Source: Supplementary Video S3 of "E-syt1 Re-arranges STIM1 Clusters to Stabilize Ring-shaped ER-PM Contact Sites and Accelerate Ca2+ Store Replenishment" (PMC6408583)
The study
The authors use live super-resolution microscopy of HEK293 cells to study contact sites between the endoplasmic reticulum (ER) and the plasma membrane, and the proteins STIM1 and E-syt1, while ER calcium stores are emptied and refilled. Stores are emptied with tBuBHQ (a reversible ER calcium pump blocker) in calcium-free solution; calcium-containing solution is then perfused in.

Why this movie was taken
It follows a general ER membrane marker together with E-syt1 around calcium re-addition. The cell expresses mCherry-Sec61β (ER membrane) and EGFP-E-syt1, imaged near the cell surface by TIRF-SIM. Left: Sec61β, in "fire" intensity colours. Middle: E-syt1, shown in red. Right: a plot of E-syt1 fluorescence (F/F0, colour scale 1 to 4) at one spot, with "+Ca2+" marking the solution change, above a kymograph ("Kym") of Sec61β; it looks the same in the first and last frames. Image scale bar 0.5 µm; kymograph bars 10 s and 0.5 µm. No running clock is visible in those frames; the frame interval of the movie is not stated.

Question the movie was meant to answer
Does the arrangement of the cortical ER or of E-syt1 change around calcium re-addition, and how are the two placed relative to each other?

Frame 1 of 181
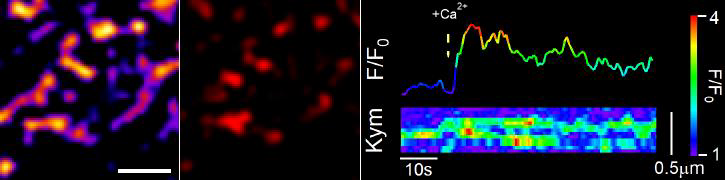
In these HEK293 cells the ER runs through the cytoplasm as a continuous network, and parts of it press against the plasma membrane at contact sites. TIRF-SIM lights only that thin surface layer, so Sec61β appears as short tubules and patches that probably connect deeper in the cell, out of view. E-syt1 is an ER-anchored tether: from other work, rising cytosolic calcium acts on its C2 domains, helping it bind plasma membrane lipids and transfer lipid between the two membranes. Emptying the stores with tBuBHQ activates STIM1, which opens Orai channels, so restoring external calcium should drive a surge of entry just where E-syt1 can sense it.

The cell is presumably still depleted and in calcium-free solution, since the plot's baseline precedes the solution change. E-syt1 already sits in discrete puncta, most lying on Sec61β-positive ER but filling only part of it, as expected if tethers occupy subdomains of cortical ER. The static plot previews the response: E-syt1 at one spot rises nearly fourfold within seconds, then partly declines, while the Sec61β kymograph goes from mostly one band to a broader, intermittently split one. The images must show whether ER moves in, E-syt1 gathers on existing ER, or both.

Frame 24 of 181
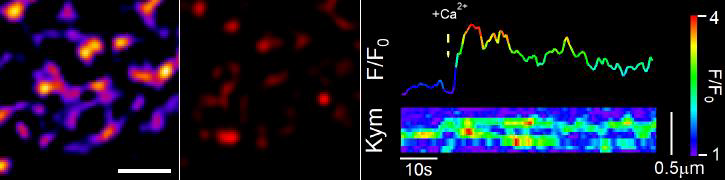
The cortical ER keeps remodelling while E-syt1 stays low, so tubule movement does not need the calcium surge. E-syt1 signal across the field falls by about a third over these frames rather than rising, consistent with a cell still in calcium-free solution, although EGFP bleaching could add to the fall. Sec61β tubules lengthen, break and rejoin between frames: one long strand links neighbouring patches, then is gone a few frames later. Several brighter patches persist with only small shifts, as if partly held near the membrane. The changing links probably combine tubule sliding and fusion with ER moving in and out of the thin TIRF layer, which the images cannot separate.

Many E-syt1 puncta fade or rearrange, but the large cluster low in the field shrinks and persists, even as the Sec61β signal beneath it weakens. E-syt1 abundance therefore does not simply follow the amount of nearby ER, supporting tether subdomains. This restless baseline means a calcium response must exceed ordinary ER turnover.

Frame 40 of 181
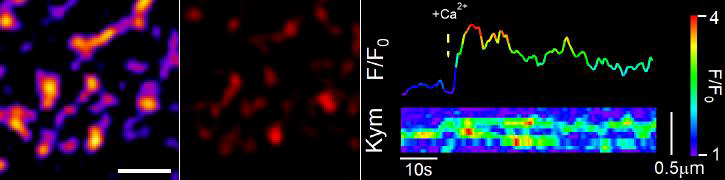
The ER is still remodelling quickly, and E-syt1 has not surged, so the cell behaves as store-depleted and calcium-free throughout this interval. E-syt1 remains mostly dim, with a few brighter clusters that stay within baseline turnover.

Sec61β-positive ER in the upper field joins into a strand, breaks into separate patches, then becomes a thick continuous tubule. This could reflect fusion, sliding or ER entering the TIRF layer. That tubule carries only modest E-syt1, while the brightest E-syt1 clusters, low in the field and near its right side, coincide with compact ER patches. ER close enough to be imaged is therefore not automatically rich in tether. In the middle of the field, short tubules briefly close into a small loop whose opening holds little E-syt1, so cortical ER can form loops without a calcium surge.

The low cluster described earlier as persistent has dispersed, and a different one is now bright; the right-hand cluster is the longer-lived one. E-syt1 clusters probably exchange or move with ER even before strong calcium binding stabilises them.

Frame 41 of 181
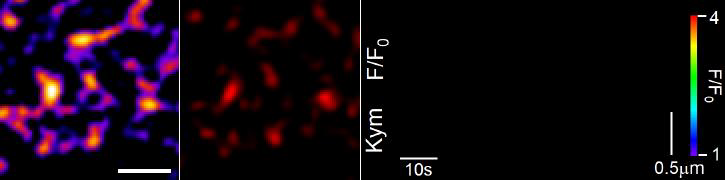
The cell is most likely still in its store-depleted baseline, with no E-syt1 surge. The E-syt1 trace and Sec61β kymograph go blank here, probably so they can be redrawn alongside the images, which would put calcium re-addition still ahead, roughly 13 s into the redrawn trace.

In this single step the ER only makes small adjustments. The upper Sec61β tubule thins along part of its length but stays connected, and faint links appear between patches in the middle and lower field, consistent with tubules extending or dipping into the TIRF layer. Below the central patch these links close into a small faint loop, with E-syt1 on the adjoining patch rather than in its opening. The E-syt1 clusters at the left, right and low in the field remain on or beside compact ER patches; the left one brightens and the low one dims. This placement therefore does not require calcium entry, though one frame cannot show how stable it is.

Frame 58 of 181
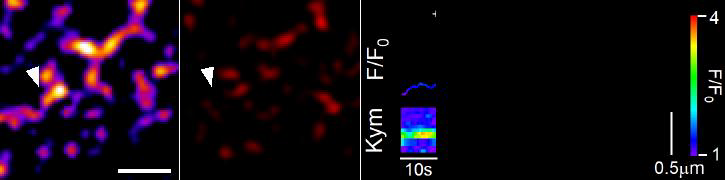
The cell still behaves as store-depleted and calcium-free: the ER keeps turning over, and E-syt1 has not surged. The redrawn trace covers about 10 s in 16 frames, roughly 0.6 s per frame, and the calcium label is only starting to appear, so re-addition is close but its effect is not yet visible.

At the marked site, E-syt1 drifts up slightly over several seconds and levels off, far below the later peak, while the Sec61β band strengthens in place. More ER lying close to the membrane could raise both signals without calcium acting on the C2 domains. The ER patch there bends into a hook-shaped tubule, then resolves into two patches; nearby, the upper tubule breaks, rejoins and links to a branch below.

The hook's lower end runs into a small Sec61β ring, which is clear for much of about 5 s and then closes up. E-syt1 is nearly absent from its opening. The depleted cell can therefore make ER rings without calcium entry or a tether punctum.

E-syt1 clusters are less durable than I suggested: the low one disperses and the right-hand one weakens and changes shape. Tether placement thus remains labile before calcium entry.

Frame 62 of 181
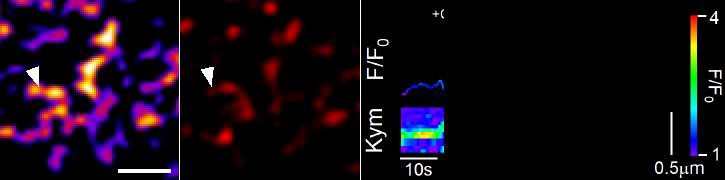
The cell is at or just before calcium re-addition, but the E-syt1 surge has not begun. The main event is an abrupt replacement of the whole ER pattern. Within two steps, the branched upper tubule and the compact marked patch give way to a separate central tubule and a bent tubule reaching the marked spot, and the frame between looks like a mixture of both. E-syt1 puncta change over at the same moment, and no sideways shift of the field brings both patterns back into register.

The difference is as large as ordinary turnover here produces in 10 s or more. Some time was therefore probably left out of the recording, or the solution change moved the membrane relative to the TIRF layer; it should not be read as the ER rebuilding itself in about 1 s. The kymograph's sideways spread begins at this break, before the calcium mark, so it does not show a response to calcium.

E-syt1 now traces a faint arc along the bent tubule, so the dim tether still follows whichever ER lies near the membrane. The small local rise in the trace, about 12 s in, straddles the break and cannot be assigned to calcium-driven binding.

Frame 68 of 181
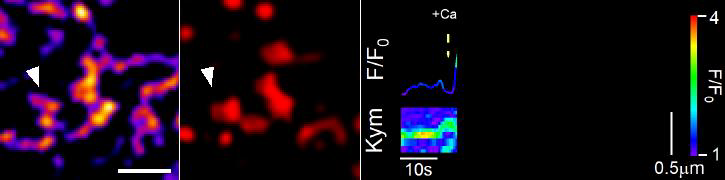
Calcium re-entry has begun, and E-syt1 is now surging onto cortical ER. The calcium mark appears at about 13 s on the trace. E-syt1 stays low for roughly 1 to 1.5 s, then climbs steeply over the last two frames as puncta across the field brighten and enlarge. The surge spans the field and follows the mark, unlike the small earlier local rise, which ended at the abrupt change of pattern before it.

Calcium entering, probably through Orai, is likely engaging the C2 domains so that E-syt1 diffusing in the ER is captured at the plasma membrane. ER approach alone fits poorly: as E-syt1 first jumps, Sec61β dims by about a fifth, both across the field and along the bent and central tubules. One step later the ER reorganises, the central tubule thickens and a long strand reaches sideways.

The largest E-syt1 patches overlie the central tubule and ER near the marked site, with a fainter extension along the new strand. The ER is still tubular as the tether arrives, with no clear ring under the main patches.

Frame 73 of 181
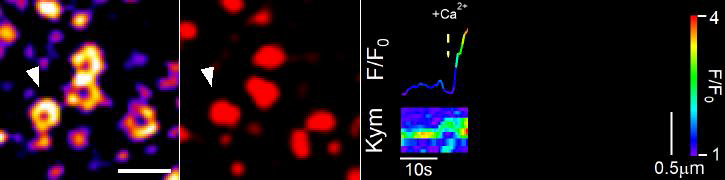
Calcium-driven E-syt1 capture continues, and over about 3 s the cortical ER beneath it reorganises from tubules into small rings. E-syt1 brightens first, then its elongated patches compact into rounded puncta, while the trace, after a brief pause, climbs to about 3.8 times baseline. Sec61β follows by 1 to 2 s: its signal around the marked site and the right-hand contact roughly doubles. ER membrane therefore also gathers at these contacts or is drawn closer to the plasma membrane. The central tubule resolves into two joined Sec61β rings that persist over the last three frames. The marked site fluctuates between ring and filled patch, ending as a clear ring roughly 0.2 µm across, and another forms at the right.

E-syt1 puncta are centred on the ring holes, so the tether is probably concentrated inside or along the rings. Bound E-syt1 may curl tubules around the contact, or crowd Sec61β out of it; the E-syt1 display is too bright to show whether its centre is hollow. Connecting strands fade, including the sideways one, through retraction or lifting out of the TIRF layer. The broad, ordered change exceeds baseline turnover. E-syt1 leading the ER suggests that it gathers on existing ER and then helps reshape it, but the order alone does not prove cause.

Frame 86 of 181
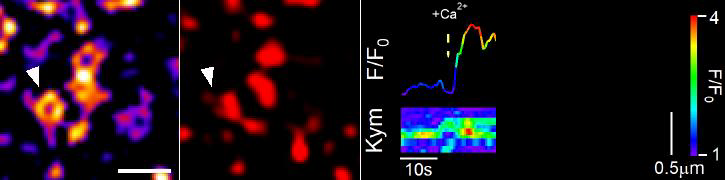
E-syt1 recruitment peaks and then partly relaxes over about 8 s, while the ER rings prove to be dynamic structures that open, fill and reform. At the marked site the trace reaches nearly fourfold, dips to about threefold, then partly recovers. The dip coincides with the ring collapsing into a patch with side arms, and E-syt1 recovers as a clear ring returns. The kymograph's single hot spot gives way to two bands flanking a dimmer gap, as expected for a line crossing a ring.

E-syt1 remains over the marked ring's hole but spreads into a side extension that separates as a smaller punctum, so captured tether can probably redistribute along the ER. The right-hand ring dims and sprouts arms while its E-syt1 punctum largely disappears, yet a neighbouring punctum persists over little Sec61β. This linked loss favours E-syt1 helping to hold rings at the membrane, although ER lifting from the TIRF layer would dim both. Falling local calcium could weaken capture, but the uneven response suggests local remodelling contributes.

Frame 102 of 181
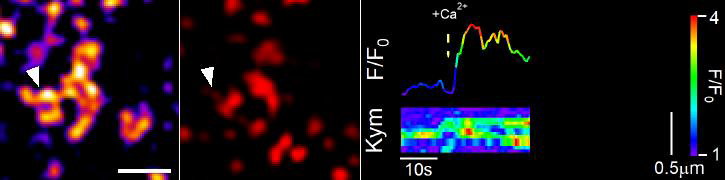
E-syt1 is partly leaving the contacts about 22 s after calcium returned, while the cortical ER stays and even strengthens. At the marked site the trace fluctuates around 3.5-fold, then slides to roughly 2.5 times baseline over about 6 s. Yet the Sec61β bands brighten and spread apart. ER withdrawal therefore does not explain this decline; weaker C2-domain binding as local calcium falls, perhaps through extrusion or reduced Orai entry, fits better, although EGFP bleaching could contribute.

The marked ring repeatedly opens and closes, is clear again while its E-syt1 is weak, then ends open and linked to the central ER. The right-hand ring re-forms and brightens with E-syt1 at about a fifth of its peak, though still above the depleted level; a faint punctum returns only afterwards, and the ring then opens into a U. My earlier suggestion that E-syt1 helps hold rings is thus weakened: strong E-syt1 accumulation is not needed moment to moment, though calcium or prior capture may have set up the ring-prone state.

Low in the field, the E-syt1 punctum over little Sec61β divides in two. It has stayed bright while tether at the other contacts fell, so loss from contacts is uneven.

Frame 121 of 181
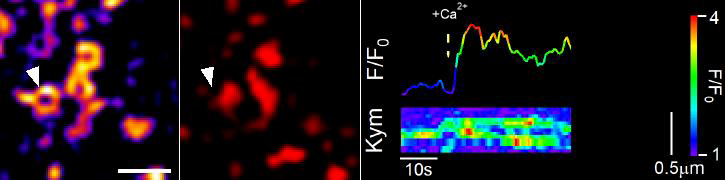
E-syt1 regains strength at the marked contact over about 11 s, so its earlier loss was reversible and was not simply EGFP bleaching. The trace bottoms out near 2.3 times baseline, then climbs in steps to about 3.4-fold at 32 s after calcium returned, before easing. Calcium that stays raised or fluctuates, or tether redistributing along the ER, could explain this. A one-way fall in calcium binding, which I favoured before, does not suffice alone.

More ER is not the obvious cause: the kymograph's two Sec61β bands fade as E-syt1 recovers, and signal shifts into the former gap. The marked ER passes from ring to open arch to filled patch, then back to a ring, which has probably moved relative to the sampled line. E-syt1 finally sits over this hole and over a new ring at the top of the central tubule.

The right-hand ring persists with moderate E-syt1, then collapses into a compact patch over 2 to 3 s as that E-syt1 falls by about a half. Here ring and tether fade together, yet earlier this ring was clear with even less E-syt1. E-syt1 abundance alone therefore does not set ring lifetime.

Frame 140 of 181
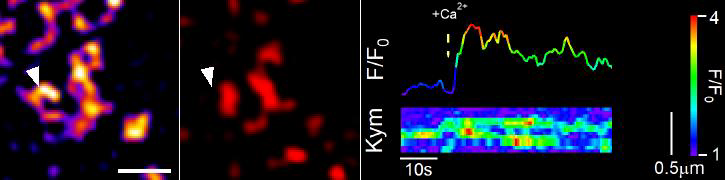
E-syt1 capture relaxes further over about 11 s, to roughly 45 s after calcium returned, but stays well above the depleted baseline. At the marked site the trace falls to just above twofold, rebounds slightly, then eases, so the recovery reported last time was transient. Lingering raised calcium probably holds the remaining tether, though local exchange and bleaching could also contribute.

The marked ring first becomes a dim, irregular patch as E-syt1 falls. It then reopens as a bright arch, and the kymograph's single central band splits in two again. E-syt1 partly recovers alongside it and ends as a compact oval in the opening, again linking local ER shape with tether placement.

On the central ER, E-syt1 stretches into a curved strand along the Sec61β tubule and briefly bends around its upper end. Tether can thus line tubules as well as occupy ring holes. The right-hand ER patch stays compact and bright with only faint E-syt1 beside it, so cortical ER can persist without strong recruitment.

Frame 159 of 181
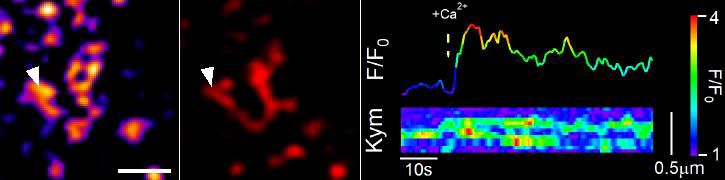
E-syt1 has settled into a fluctuating plateau about 56 s after calcium returned, and its compact contact gives way to a strand. The marked site dips to about twofold and recovers to somewhat above it, so tether remains captured without another surge, probably because calcium stays modestly raised.

The marked E-syt1 punctum first rounds up, then sends out an arm and breaks into branches, which end as a thin strand curving to the central ER. Sec61β changes the opposite way: its arch closes into a filled patch, and the kymograph's two bands merge. Loss of the opening thus accompanies loss of the compact punctum. The strand probably reflects tether spreading along tubules, although part of it crosses an area of faint Sec61β.

On the central ER, a clear Sec61β ring forms and elongates, with E-syt1 still concentrated over its hole. The ring–punctum pairing therefore recurs well after the peak, while the right-hand ER patch persists with little E-syt1.

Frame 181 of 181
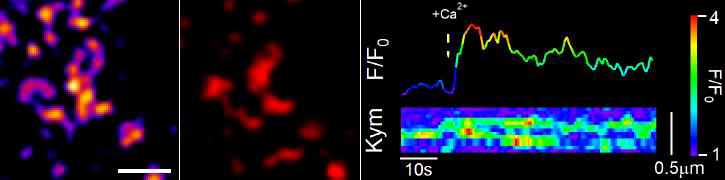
The cell stays in its calcium-replete, lower-plateau state: E-syt1 remains captured at contacts while the ER beneath keeps switching shape. The trace and arrowhead stop as this interval begins, so these last 12 s or so, to roughly 68 s after calcium returned, can be judged only from the images. They show neither a second surge nor a return to the dim baseline, even though Sec61β fades across the field.

At the marked site, Sec61β opens into a ring, becomes a bright arch, thins to fragments, refills as a patch and ends as a dim hook. E-syt1 draws back from its thin strand into a compact punctum, finally under the hook, so the spreading seen last time was reversible. On the central ER, the E-syt1 strand itself encloses a small dark gap for about 4 s, so tether can also run around an opening. The strand later breaks into pieces, partly rejoins, then splits again.

Overall, calcium gathered E-syt1 onto existing ER, more Sec61β then concentrated at those contacts, and rings and arches surrounding tether puncta became much more frequent. The pairing is loose: the right-hand ER persists with faint E-syt1, and the low punctum stays over almost no Sec61β. Whether the tether shapes rings or settles into them remains unresolved.

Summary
In HEK293 cells, the cortical ER meets the plasma membrane at contact sites. E-syt1 is ER-anchored, and from other work it is recruited to cortical ER when calcium rises (PMC8995094). Times below come from the trace, at roughly 0.6 s per frame. During store depletion, Sec61β-labelled tubules broke, joined and shifted continually, while labile E-syt1 clusters stayed dim. The pattern of both proteins then changed abruptly about 12 s into the trace, probably because time was left out or the solution change moved the cell; this is not a calcium response. Calcium returned at about 13 s. After a lag of 1 to 1.5 s, E-syt1 rose steeply, peaking nearly fourfold about 6 s after re-addition, probably because calcium entering through Orai promoted its capture. One to two seconds behind it, Sec61β roughly doubled at the marked contact and tubules reorganised into rings about 0.2 µm across, with E-syt1 puncta centred on them. E-syt1 fell to about 2.3-fold by roughly 24 s, briefly recovered to 3.4-fold near 32 s, then settled just above twofold. Rings kept opening, filling and re-forming until about 68 s, while E-syt1 alternated between compact puncta and strands.

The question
Both change. Scattered dim E-syt1 clusters (frames 1 and 41) become large bright puncta (frames 68 to 73). Cortical ER goes from mainly tubules and patches, with about one closed ring per five frames, to more than one ring per frame (frames 74 to 121). Their relative placement also changes. Before calcium, rings are rare and hold little E-syt1 (frames 52 to 55). Afterwards E-syt1 is strongest over the ring hole and falls to less than half at the Sec61β crest in the rings that are not saturated, so tether mostly fills the hole rather than lining the ring. At times it also follows tubules (frame 140). The calcium-free ring shows that rings do not strictly need calcium entry. E-syt1 rises before the rings form, but one small region without a calcium-free or E-syt1-depleted control cannot establish cause. The break before re-addition also means that baseline and response are not one continuous record.

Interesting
First, the right-hand ring re-formed with E-syt1 at about a fifth of its peak (frames 94 to 96). Continuous strong accumulation may be unnecessary once calcium has set up ring-prone ER, or other tethers may suffice. In the paper's KDEL movie (Video S4), a ring likewise outlasts the fall in E-syt1. I am moderately confident of the decoupling, less so of the cause. Depleting E-syt1, or mutating its calcium-binding C2 sites, and counting rings would test this.

Second, E-syt1 recovered at the marked contact around 32 s as the kymograph's Sec61β bands faded (frame 121). Simple bleaching cannot explain a rise; fluctuating calcium or tether moving along the ER could. Confidence in the rise is good, in its cause low. Simultaneous local calcium imaging and photoactivated E-syt1 would separate these.

Third, E-syt1 sits where Sec61β is weak: in ring holes, and in a low punctum over almost no Sec61β from about frame 84 to the end, nearly a minute. Video S4 shows the same ring holes with a luminal ER marker, so exclusion of Sec61β alone is unlikely; the ER there may be very thin or flattened. Confidence in the pattern is good, in the reason low, because the holes approach the resolution limit. Correlative electron microscopy would help.

